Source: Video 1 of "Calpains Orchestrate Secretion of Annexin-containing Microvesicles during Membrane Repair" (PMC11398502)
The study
The authors injure the plasma membrane of cultured human cells, with a laser or a pore-forming toxin, and study how calcium-responsive proteins (annexins and calpain proteases) act in the response.

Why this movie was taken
It is part of the basic description of laser wounds. HCT116 human colorectal cancer cells (no genetic change is mentioned for this movie) are bathed in DMEM with FM1-43, shown in orange. This dye does not cross intact membrane; it stains the cell surface and can brightly stain internal membranes if the plasma membrane is disrupted. A 1 × 1 µm square over the free edge of one cell was ablated with a UV laser; the arrow marks the site. Single-panel confocal view, 63× objective, live. Printed times are relative to the first image after ablation, from -46 s to 423 s. Scale bar 5 µm.

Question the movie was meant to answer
How does FM1-43 staining change over time at the wound, inside the wounded cell and around it, compared with neighbouring cells?

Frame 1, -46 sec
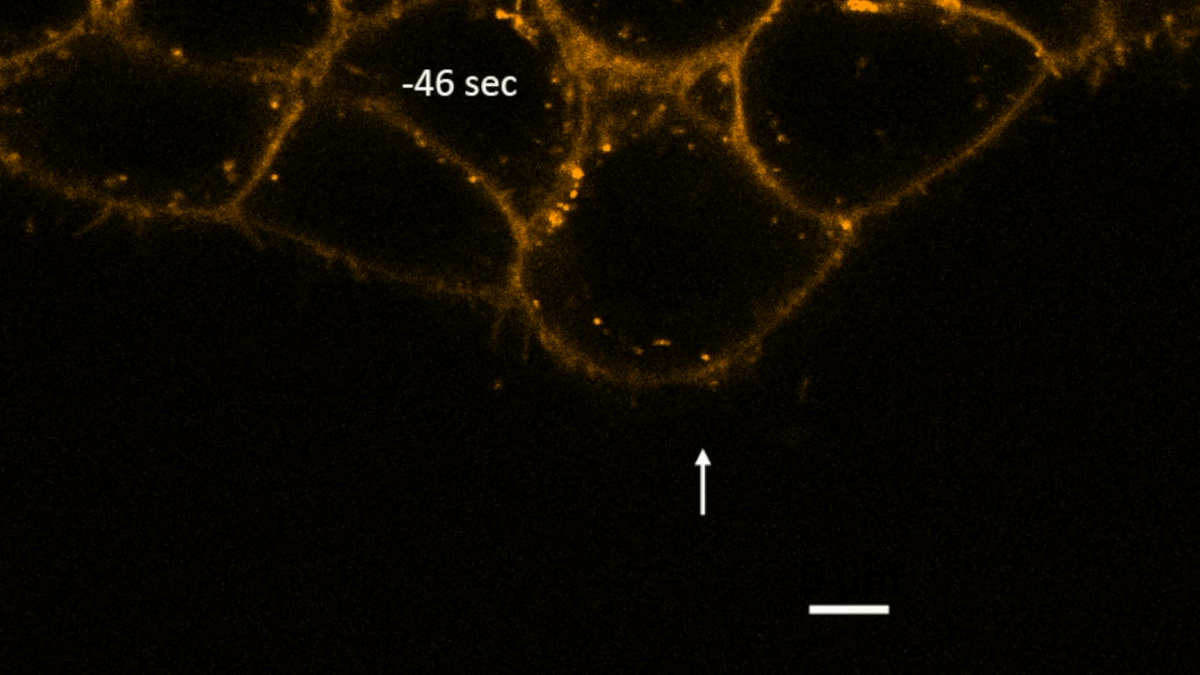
These HCT116 cells form an epithelial island, pressed together along shared borders and exposed to medium along a free edge, where the target cell bulges outward. Each cell's plasma membrane separates cytosol with very low free calcium from medium holding roughly ten thousand times more. A breach would therefore let calcium rush in, and in other wounded cells this influx recruits annexins, activates calpains and drives resealing or shedding of damaged membrane. FM1-43 tests that barrier: it fluoresces when it inserts into lipid but normally stays in the outer leaflet, so it should reach the bulk of the internal membranes only through a hole.

Before ablation, the barrier is intact in the target cell and its neighbours, since dye outlines every cell while the interiors, packed with unstained organelle membranes, stay almost dark. Contacts between cells tend to look brighter than the free edge, probably because two membranes lie side by side there. The target cell already holds about a dozen bright puncta, some beneath the free edge and many between the nucleus and a cell contact, more than the adjacent cells show in this section. They are probably endosomes that took up dyed membrane by normal endocytosis, so puncta alone need not mean leakage. Fine filopodia or retraction fibres project from the free edge. The surface above the arrow is smooth and continuous, giving the baseline against which dye entry and membrane remodelling can be judged.

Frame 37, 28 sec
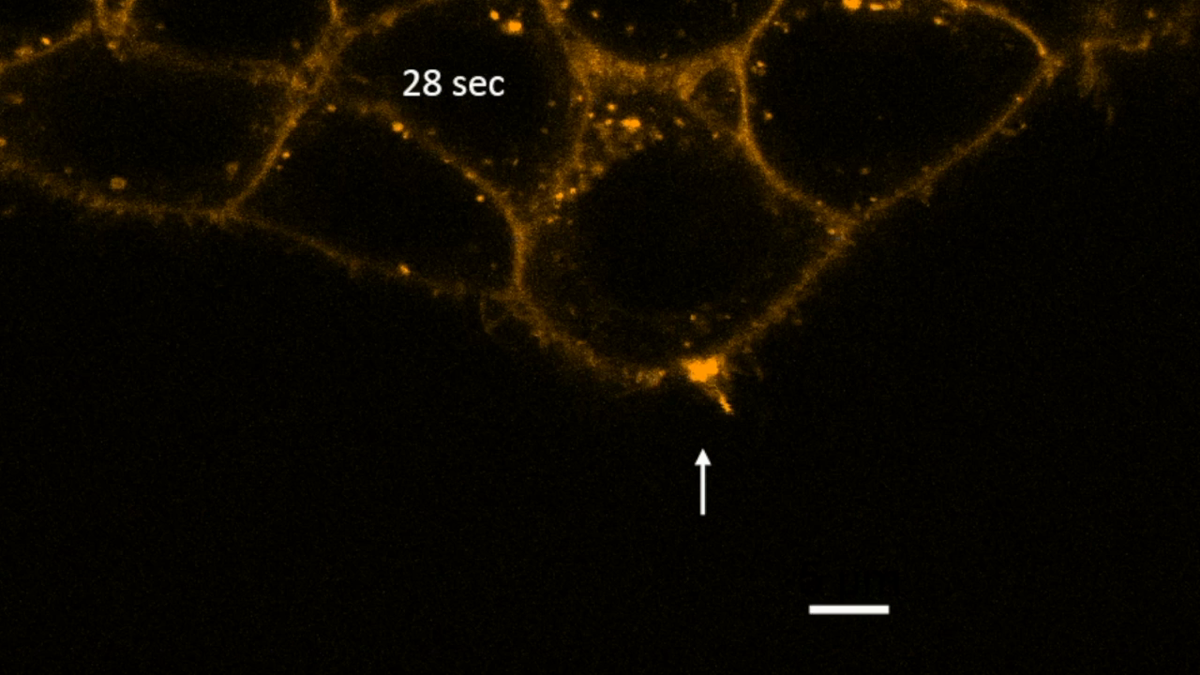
The laser has breached the target cell's surface, and over the next half minute FM1-43 builds up on membrane at the wound instead of flooding the cell. A focus about 1 µm across is already there in the first image after ablation, and by 28 s it has grown three- to fourfold in area into a dense, irregular patch 2-3 µm across. Dye is probably reaching newly exposed inner leaflets and nearby organelle membranes. Vesicles fusing with or crowding at the hole, or membrane folding there, could add to the signal.

A thin process extends outward from the patch by 9 s and is thicker and brighter by 28 s. It could be damaged membrane being pushed out, an early form of shedding, or an existing filopodium that has gained dye.

Deeper in, a faint haze builds between the wound and the nucleus from about 19 s, and by 28 s the wound-facing border of the nucleus is slightly brighter than before injury. Cytoplasm in the neighbours does not change, so a little dye has probably passed the hole and reached endoplasmic reticulum and nuclear envelope. Entry is limited, but this alone does not prove resealing. Neighbours keep their outlines and dark interiors, and moving puncta there and in the target cell fit ordinary endosome traffic, already present before injury.

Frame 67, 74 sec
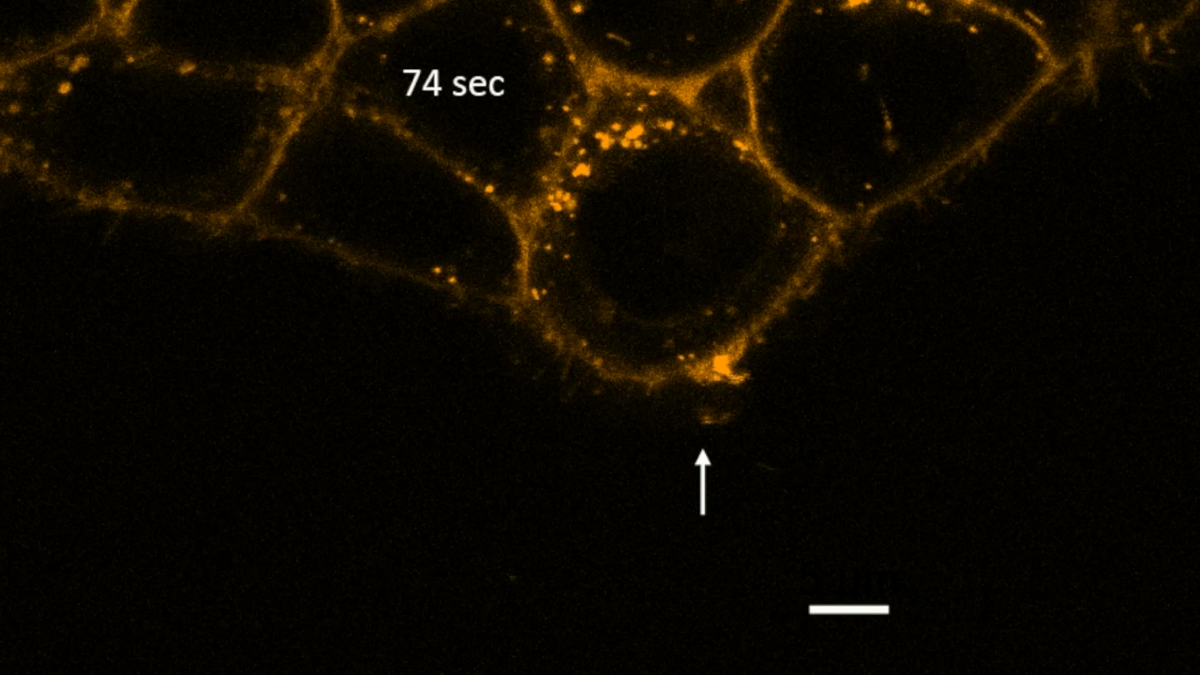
The wounded cell's stained patch grows to its largest and then begins to shrink, as damaged membrane appears to be cast off. The single process gives way to several by 37 s, which keep changing shape, and by 65 s the patch spans about 4 µm and covers about 7 µm², looking like a cluster of small vesicles or loops, with a separate speck in the medium. At 74 s the patch is more compact, about 5 µm², and a smeared fragment lies just outside it with no visible link to the cell. This favours shedding over a dyed filopodium, although a connection outside the optical section remains possible. In other wounded cells, annexins and ESCRT-III help shed damaged membrane after resealing [PMC6802926]; neither is visible here.

The wounded cell's own surface also stains more strongly on one flank of the injury, roughly doubling 2-5 µm away by 65 s while neighbours' free edges stay constant. Dye spreading into the inner leaflet, added membrane or local folding could each do this.

Inside, puncta beside the nucleus, on the side away from the wound, become brighter and more numerous from about 56 s. They are probably endosomes or lysosomes, filled by endocytosis or stained by dye that leaked in. A faint rim, clear by 46-56 s, now traces the nucleus, suggesting that some dye has reached the nuclear envelope or nearby ER. Most neighbouring cytoplasm stays dark, with only mobile puncta and a short tubule, so leakage remains limited and resealing unproven.

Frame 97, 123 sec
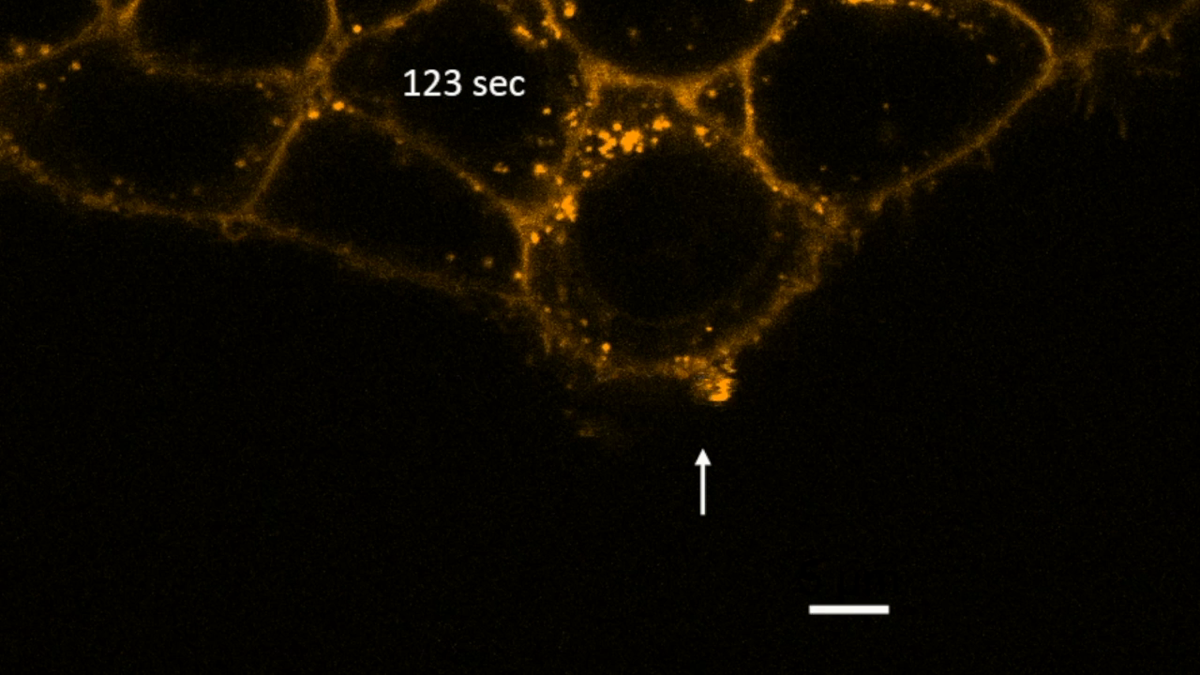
The wounded cell keeps a knot of membrane at the injury while loose membrane moves through the medium beside it. The patch stays about 2-3 µm across but keeps rearranging: it is streaky at 84 s, and by 123 s it is a grainy cluster bulging outward, probably small vesicles or folded membrane still attached to the cell. The fragment seen at 74 s is gone by 84 s. From 93 to 113 s, dyed material appears several micrometres along the free edge, nears the surface, then fades to a smear by 123 s. This strengthens the case for shedding, although fragments drifting through the optical section, or swinging on an unseen tether, cannot be counted as separate release events.

Inside, the stained patch has not spread inward, and the nuclear rim and cytoplasmic haze remain faint. Dye entry has probably slowed, as expected if the hole is closing or plugged, but FM1-43 cannot show closure directly. Perinuclear puncta stay bright and shuffle position; neighbours also contain mobile puncta, so endocytosis probably contributes.

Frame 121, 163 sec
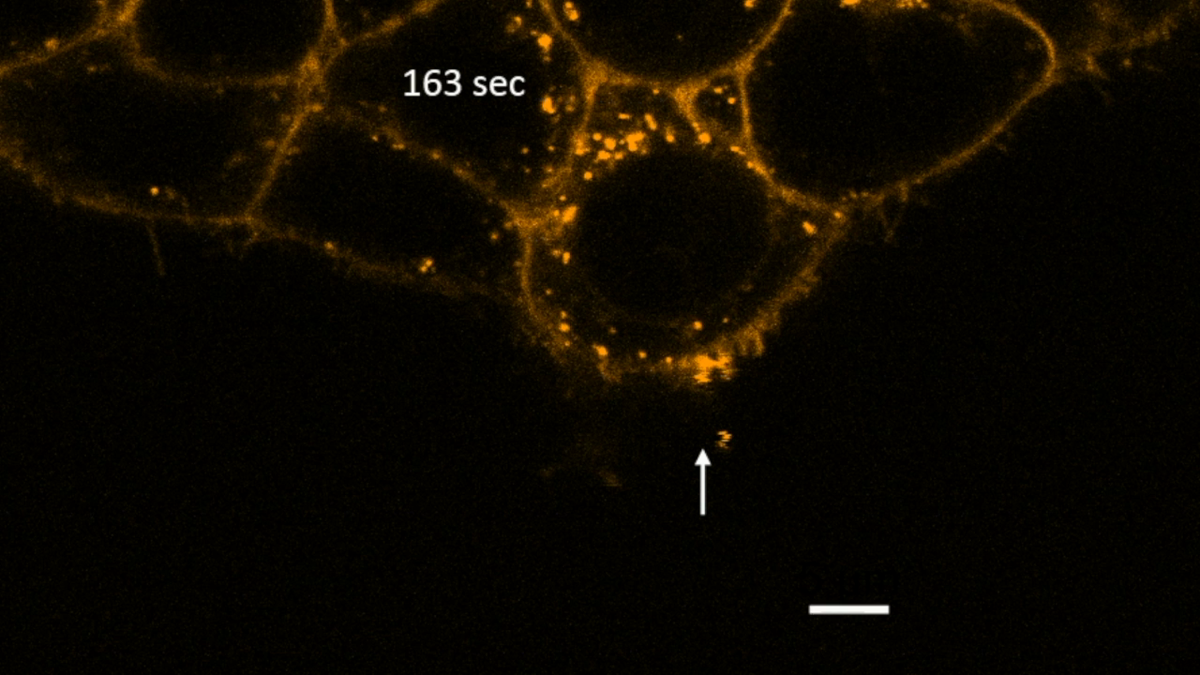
The wounded cell's patch flattens against the surface, while the membrane beside it becomes more strongly stained and ruffled. The outward bulge subsides by 143 s and stays low, but bright membrane still covers 3-4 µm² and shows no net loss from 133 to 163 s. The cell is therefore probably drawing the knot in or spreading it, although small losses could be hidden. Dyed clumps hover several micrometres off the free edge from 133 to 153 s, and at 163 s a small speck lies about 4-5 µm beyond the wound with no visible link to it. Its jagged outline reflects movement during the scan, as expected for a free or loosely tethered vesicle cluster. The patch looks jagged too, so some of its membrane is probably only loosely anchored.

On the flank 2-5 µm from the injury, surface staining reaches about 2.5 times its level before ablation by 163 s, and short projections stand out there, while neighbours' free edges hardly change. More than a doubling is hard to explain by dye filling the inner leaflet alone, so extra membrane is probably folded or packed there, perhaps by actin-driven protrusion. Exocytosis could also add membrane; early endosomes fuse with the surface of wounded myoblasts [PMC10667805], but no marker tests that here.

Puncta beneath the wounded edge are slightly more prominent, while the cytoplasmic haze and nuclear rim hardly change. Continued endocytosis with little further leakage would explain this, and resealing remains likely but unproven.

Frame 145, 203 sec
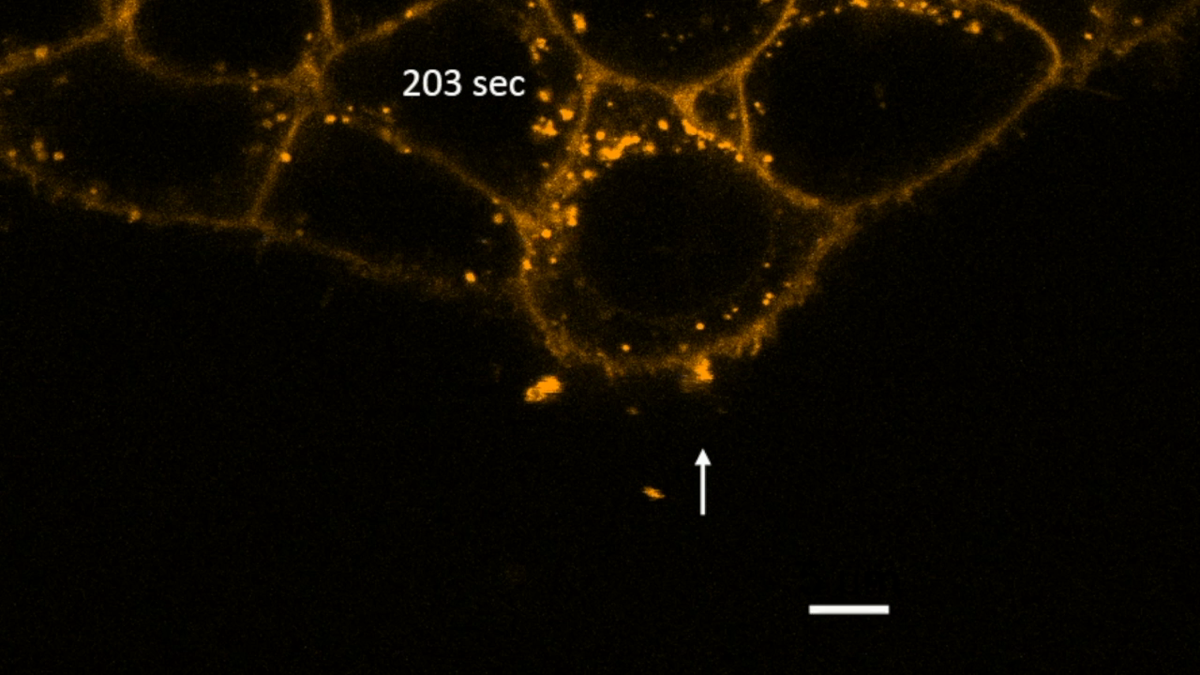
The wounded cell now holds less membrane at the injury, while larger pieces drift in the medium. The patch still juts outward at 183 s, covering about 4 µm², then drops to a low, flat, still bright thickening of about 2.4 µm² at 193 s, and by 203 s is a more compact focus of about 2 µm². The total falls throughout, so shedding or retrieval could explain the reduction, although membrane leaving the optical section could contribute. The adjoining flank of the free edge stays unusually bright and ruffled, at about 2.5 times its level before ablation, while neighbours' edges do not, so the surface response reaches beyond the patch.

From 173 s a clump roughly 2 µm across hovers off the free edge, then drifts closer to the surface about 10 µm from the wound by 203 s, with no visible link to the cell. Another fragment lies about 8 µm out. This supports detached vesicle clusters, although their release was not captured.

Inside the target cell, the nuclear rim stays faint and dye does not spread from the wound, as expected if leakage remains low. Puncta also become more noticeable in an uninjured neighbour, strengthening the case that endocytosis supplies much of this signal.

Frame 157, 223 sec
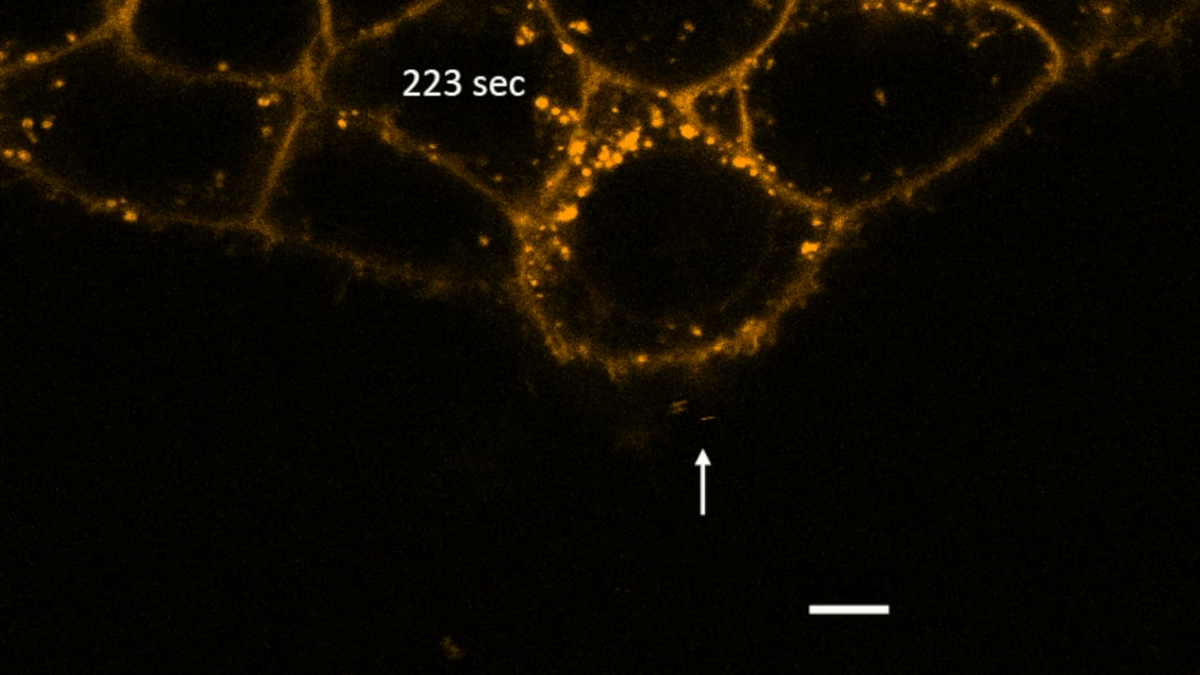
The wounded cell appears to shed the main membrane knot at the injury. At 213 s, the bright focus lies 1-2 µm beyond the surface, with a dark gap and a smaller fragment between them. By 223 s, only thin streaks, distorted by movement during the scan, remain about 3-4 µm out. This is the clearest evidence so far for release from the wound, although an unseen tether or movement out of the optical section remains possible. The larger clump farther along the edge also moves outward, resolves into two lobes by 213 s, then disappears, probably by drifting away.

The surface at the injury now looks continuous and about as bright as adjacent membrane, as expected if the cell has resealed and discarded damaged membrane. The nuclear rim and cytoplasmic haze still do not strengthen, supporting low leakage without proving closure. Puncta reposition beneath the wounded edge and gather along both sides of the target cell; continued endocytosis and vesicle transport probably explain them, since neighbours show similar puncta.

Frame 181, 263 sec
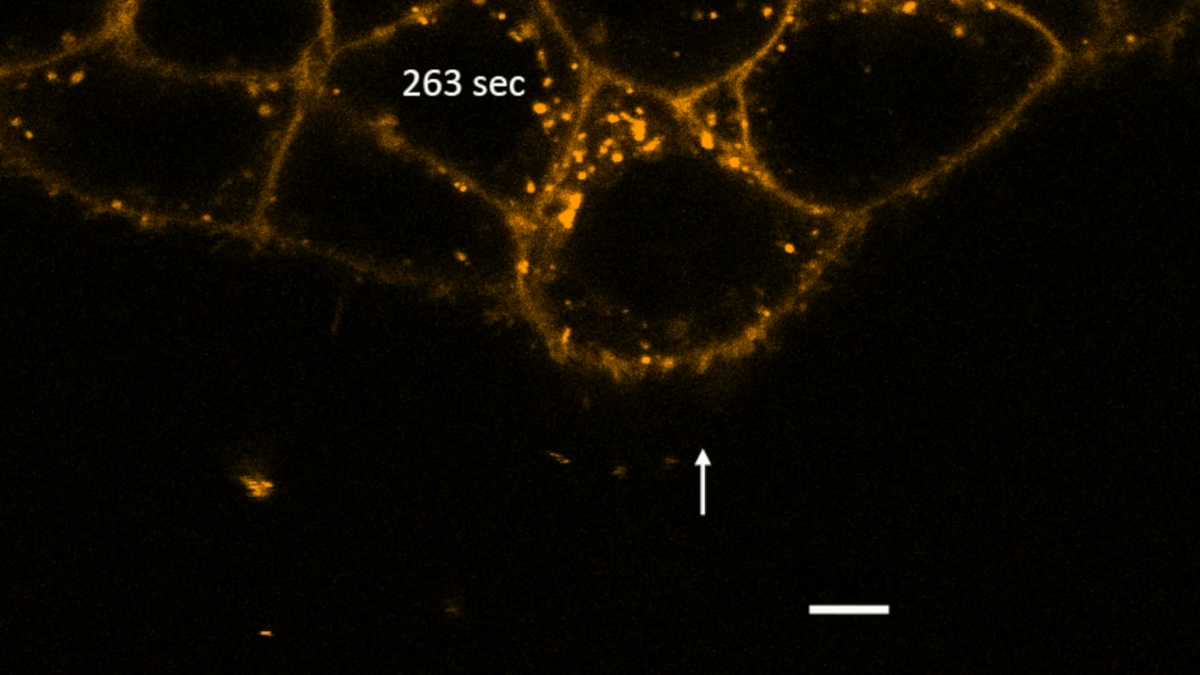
The wounded cell now keeps a continuous surface without rebuilding the membrane knot, while fragments disperse through the medium. Only a faint tuft shows at the injury at 243 s, and by 263 s the edge there resembles adjacent membrane. This persistence strengthens the case for resealing and for loss of the damaged membrane, though not proof of either.

Large clumps appear about 7 µm off the edge at 233 s and farther out at 243 s; by 263 s one lies nearly 30 µm from the wound, too far for a short tether. Three streaked specks still hover 6-7 µm beyond the injury. These are probably vesicle clusters drifting free, but their paths between images cannot be traced, so their origin remains uncertain.

Inside, puncta on one side of the nucleus gather into a larger bright body by 243 s that persists, probably endosomes clustering or fusing. The nuclear rim and general cytoplasm do not brighten, as expected if internal dye now comes mainly from endocytosis.

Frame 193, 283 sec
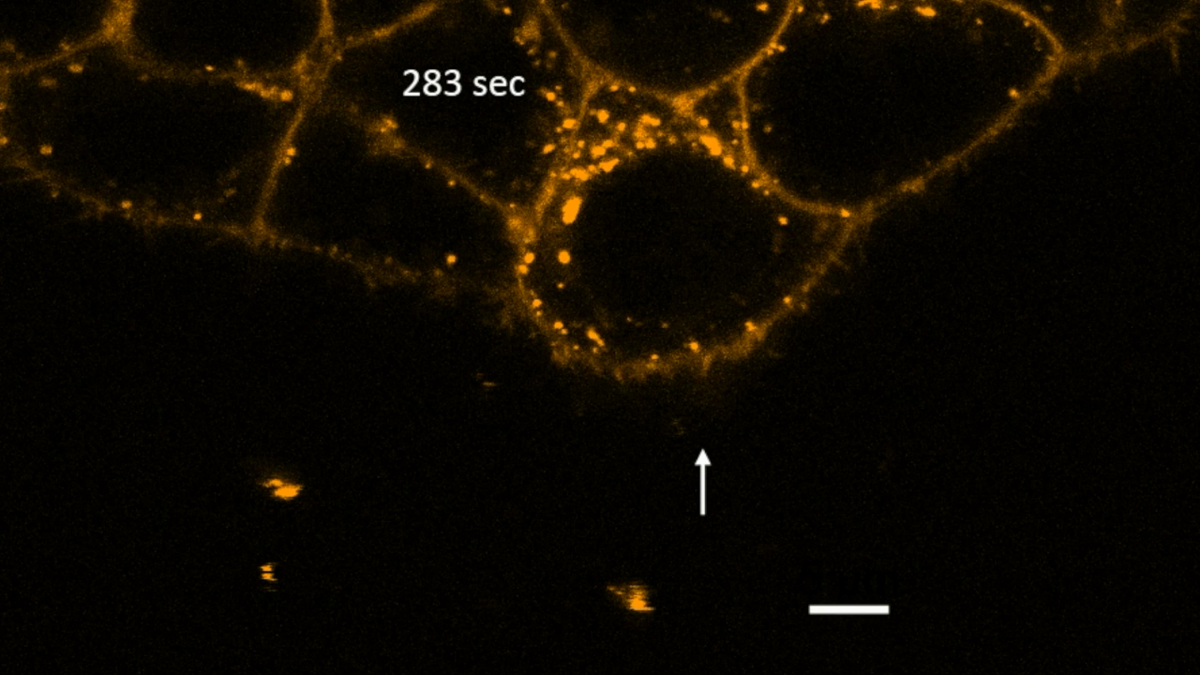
The wounded cell holds its surface closed to further visible dye spread while its internal vesicle load keeps growing. Puncta pack more densely around the nucleus on the side away from the wound, forming an arc by 283 s, and the large bright body there tightens from an irregular cluster into a compact oval. Endosomes are probably clustering or fusing as they move inward. This cell holds more and larger puncta than most neighbours, but it also held more before injury, and the neighbour across the contact has likewise gained two- to threefold. Ordinary endocytosis by an already active cell could therefore account for much of the load. Wound-stimulated uptake remains possible: in wounded endothelial cells clathrin-mediated endocytosis rises near the wound after resealing [PMC11672324]. Dye that entered early and collected in endolysosomes, or a difference in which cytoplasm lies in the optical section, could also contribute.

At the injury, only a faint tuft comes and goes, and the knot does not return. Three bright clumps hover in the medium about 15-30 µm from the wound, shifting and changing shape between images, as expected for loose vesicle clusters; their origin remains untraced.

